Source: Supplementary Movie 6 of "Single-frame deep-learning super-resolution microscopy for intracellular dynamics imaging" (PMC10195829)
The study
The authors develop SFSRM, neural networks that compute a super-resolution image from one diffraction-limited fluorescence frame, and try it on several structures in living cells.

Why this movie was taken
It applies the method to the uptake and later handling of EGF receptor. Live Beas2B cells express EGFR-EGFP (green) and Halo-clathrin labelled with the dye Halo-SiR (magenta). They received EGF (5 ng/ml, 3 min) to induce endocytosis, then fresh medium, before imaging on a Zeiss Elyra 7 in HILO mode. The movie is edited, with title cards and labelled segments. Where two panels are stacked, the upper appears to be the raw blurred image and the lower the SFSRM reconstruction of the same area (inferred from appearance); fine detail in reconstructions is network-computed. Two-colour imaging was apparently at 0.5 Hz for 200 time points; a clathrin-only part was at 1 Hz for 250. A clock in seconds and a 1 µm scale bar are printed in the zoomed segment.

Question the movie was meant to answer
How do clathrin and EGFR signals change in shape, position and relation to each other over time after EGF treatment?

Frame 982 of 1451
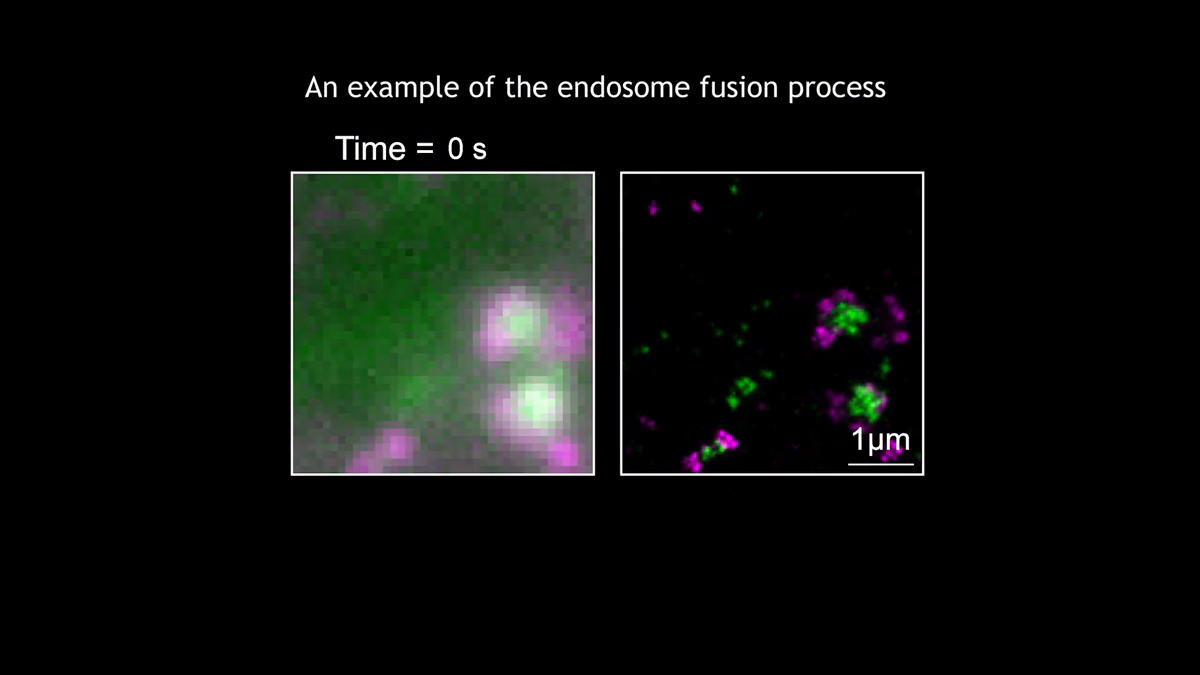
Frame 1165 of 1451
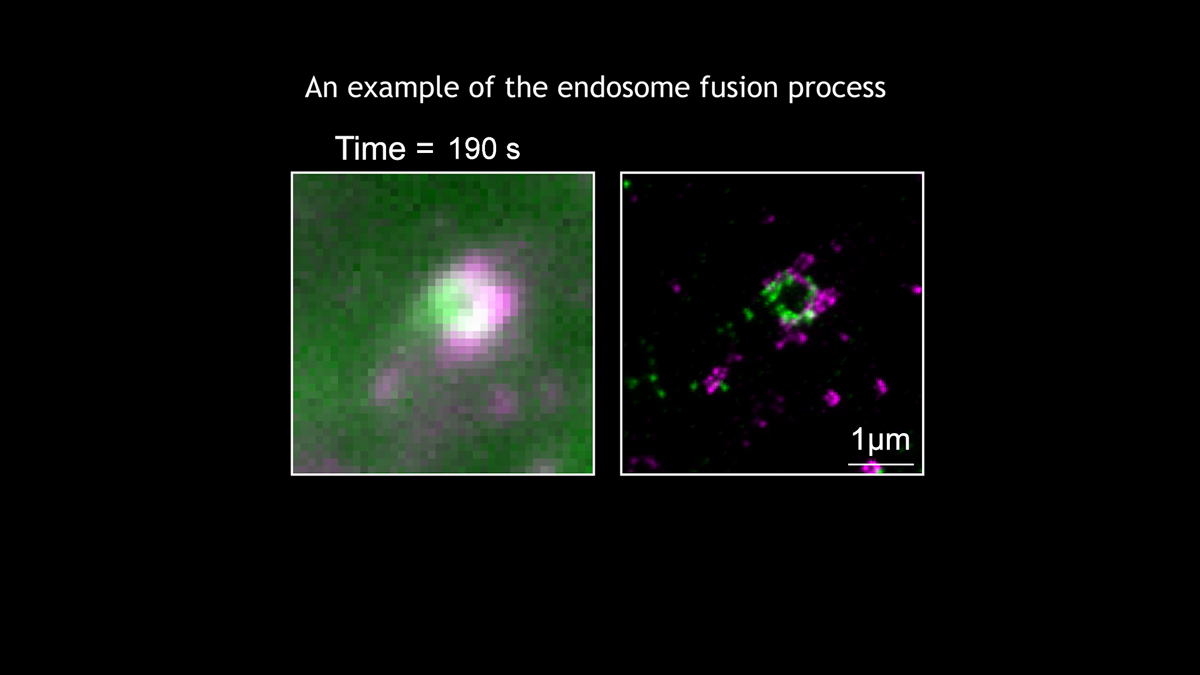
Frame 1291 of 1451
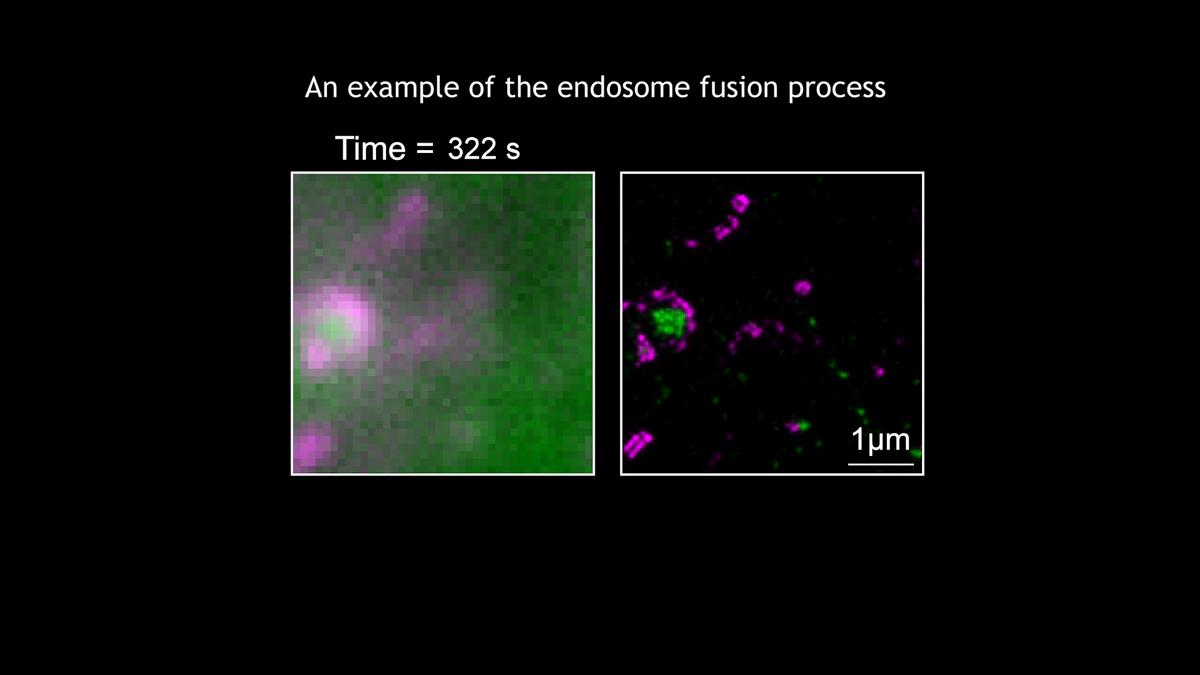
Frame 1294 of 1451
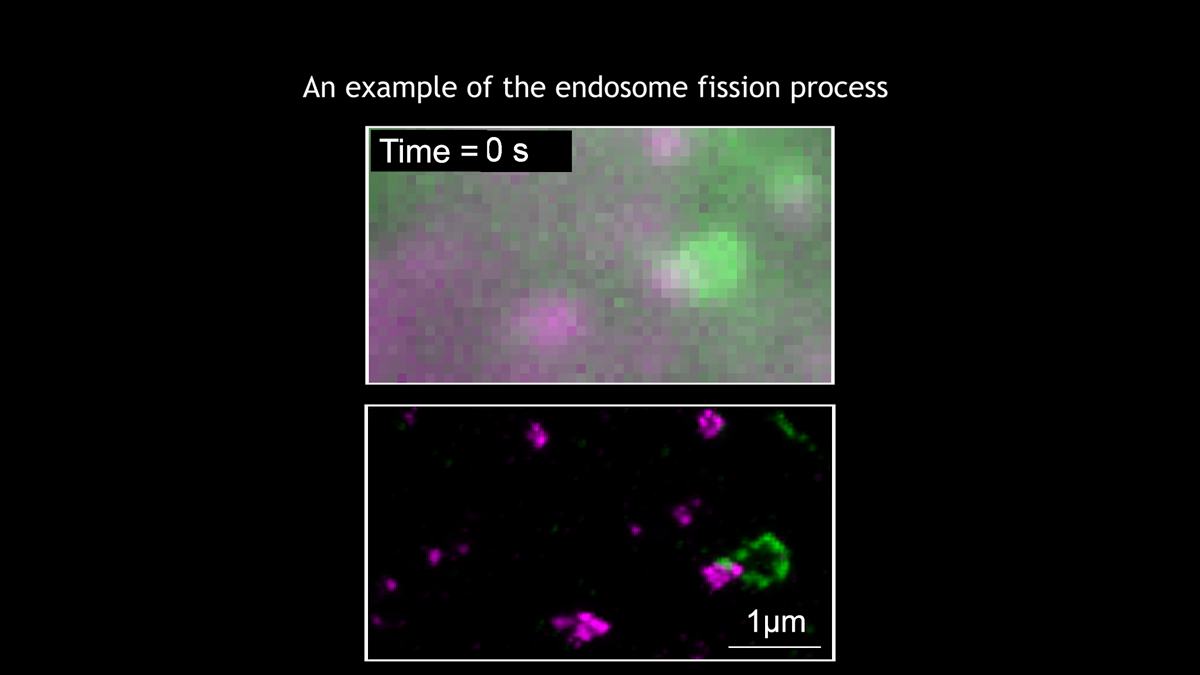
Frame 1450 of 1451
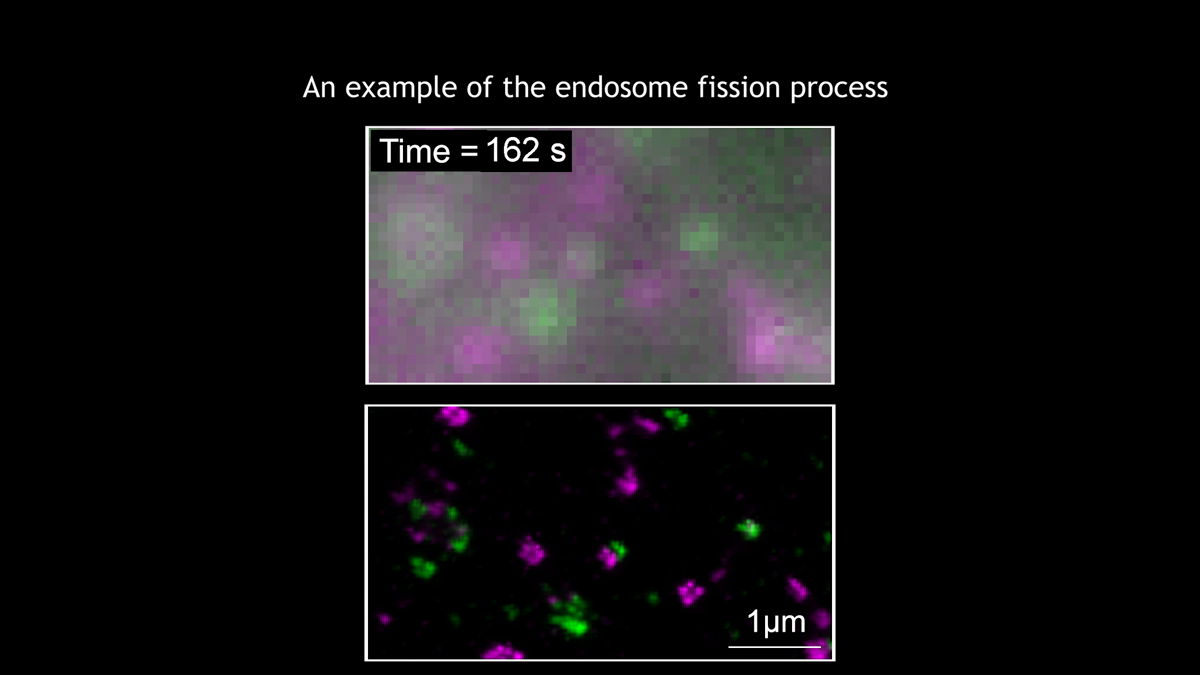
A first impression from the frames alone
Joined endosome changes from an EGFR ring with one-sided clathrin to an EGFR core enclosed by a clathrin rim. Seen: at 190 s EGFR is a ring with clathrin mainly on one side. By 316–322 s clathrin surrounds a compact EGFR core, and the rim and core are visible in the blurred image too, so the layout is not only network-computed. Known: Hrs and clathrin mark endosomal sorting domains where EGFR enters intraluminal vesicles. Inference: receptor may leave the limiting membrane for the lumen within about two minutes of merging, which would link fusion to a switch toward sorting. A clathrin layer around so much of one endosome is more than the usual small flat patch. Pits in the membrane beneath, or a cluster of coats around a shrunken endosome, could look alike.

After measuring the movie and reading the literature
Clathrin briefly rings one merged endosome
In one apparent merger of two receptor-carrying compartments, the coat protein clathrin later forms a real ring around the remaining receptor signal, but the receptor's compact look was already there before merging and nothing shows that receptor moved inside.

The decisive tests for receptor moving inside the endosome, a limiting-membrane marker, Hrs and z-sections, cannot be run on this movie, and the tests that could be run went against that reading. Everything below concerns one endosome in one fusion event.

Two EGFR-bearing endosomes come together and by about 190 s look like one larger body. Later, clathrin forms a real ring. In the camera image, clathrin at the centre falls to 0.64-0.73 of the surrounding ring in 9 of 9 sampled frames from 297 to 322 s, against 0 of 12 frames passing the same threshold at 184-222 s and 0 of 24 at 222-294 s. EGFR in the body also changes, from flat or slightly hollow (1.02) to centre-peaked (0.79).

The first reader's account needs three corrections. Clathrin was not cleanly one-sided at the start; it already lay round much of the body. The EGFR core was not a new state: before merging, 26 of 27 sampled frames of three EGFR bodies were just as centre-peaked, and raw half-widths were similar. And EGFR became centre-peaked about 50 s before the clathrin ring, so they are not one switch. The network's choice between drawing a ring or a core also fluctuates while the raw profile is steady.

One count favours a genuine late change. A deep raw clathrin ring appears before merging in only 1 of 27 frames, although the reconstruction shows clathrin around an EGFR core at 0 s. The sustained ring is therefore late, and it distorts by 355-392 s in the wide view.

EGFR and clathrin both fall by roughly 40-50% locally after about 215 s. Material may have left, as the authors describe for clathrin, or the body may have moved in depth; spot contrast elsewhere is steady, so the stage did not grossly defocus. A simple optical model suggests that an evenly coated sphere would not give so deep a clathrin hole, which favours a collar of patches (assumed optics).

My reading is a smaller, remodelled endosome in a patchy clathrin collar. Lumenal sorting, depth effects and clathrin on neighbouring membrane stay open; the cause is untested.

The source pictures this event in Fig. 7b, including core-in-rim panels at 0 and 314 s, without describing them; Supplementary Fig. 29 shows only pits. EGFR/Hrs/clathrin coats with vesicles forming beneath are established (PMC6062606). What remains new is one sustained near-closed ring, n = 1.

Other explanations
1. EGFR moved into intraluminal vesicles after fusion (about 12%). For: clathrin/Hrs coats mark ILV-forming sites within minutes of EGF (PMC6062606); late ring is sustained. Against: EGFR core was present before merging, is unresolved in raw, lost half its local signal, and scattered by 355-392 s; one ESCRT wave is reported to form one ILV, so bulk relocation within two minutes is unexpected. Needs a limiting-membrane marker, Hrs and z-sections: cannot be run here.
2. Height change of the endosome or focal offset between colours (about 18%). For: both signals dim; simulated defocus by 0.6 um turns a ring into a filled disc (1.37 to 0.78); no registration step found in searched passages. Against: both channels were flat or ring-like together at 188-218 s; spot contrast outside the body barely changes (EGFR 1.73 to 1.69, clathrin 5.17 to 5.02), so no gross stage defocus, though the endosome itself may have moved in depth.
3. Pits or a plaque on the membrane beneath (about 12%). For: patchy ring, neighbouring puncta. Against: ring moves with the EGFR body over 297-322 s. Not excluded.
4. Network artefact: rejected for the clathrin ring (raw). It does affect EGFR ring/core detail: reconstructed inner/shell ratio spans 0.27-1.49 in one pre-fusion body while raw stays 0.88-0.99, and reads 0.71 at frame 1282 amid otherwise 1.3-2.3.
Remainder: other causes.

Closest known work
Nearest: PMC6062606 (opened, passages): EGF-positive endosomes carry EGFR/Hrs/clathrin coats recruited in waves, with ILVs near the coat from 5 min. Same cargo, coat and time range; there the coat is a bounded microdomain, and no near-complete ring after fusion was found in passages read. Left as new: a sustained near-closed clathrin ring on one endosome, n = 1. PMC10195829 (opened; source) pictures it without comment. PMC10868400 (opened, passages): separate clathrin/ESCRT-0 patches and lumenal or perimeter Notch on Drosophila endosomes; different cargo, no fusion-linked ring in passages read. PMC8635980 (opened; clathrin/Hrs search had no match). PMC6733968 (abstract only): STORM of adaptors and clathrin at TGN/endosomes.

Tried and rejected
Network-only clathrin ring: rejected by raw profiles. My first draft leaned on a pre-fusion clathrin ring at 44 s; counting showed 1 of 17 frames, so that argument was narrowed. Saturation: fused frames have up to about 1% saturated pixels, late ones essentially none, so the late hole is not clipping, but clipping may flatten the fused EGFR top. Joint-centroid radial profiles smeared the ring; redone EGFR-centred. First ring search returned nothing, rerun as a check. Gaussian widths of merged bodies were implausible and not used. Wide-view survey: 21-27 clathrin-associated EGFR maxima at four early times; 2 hits in total above closure 1.1, both in EGFR haze beside bright clathrin spots when inspected, not rings around endosomes. That survey also scored the pre-fusion pair only about 0.7-0.8, so its sensitivity at this display size is unproven. Bleaching of EGFR could not be checked on other raw late endosomes.

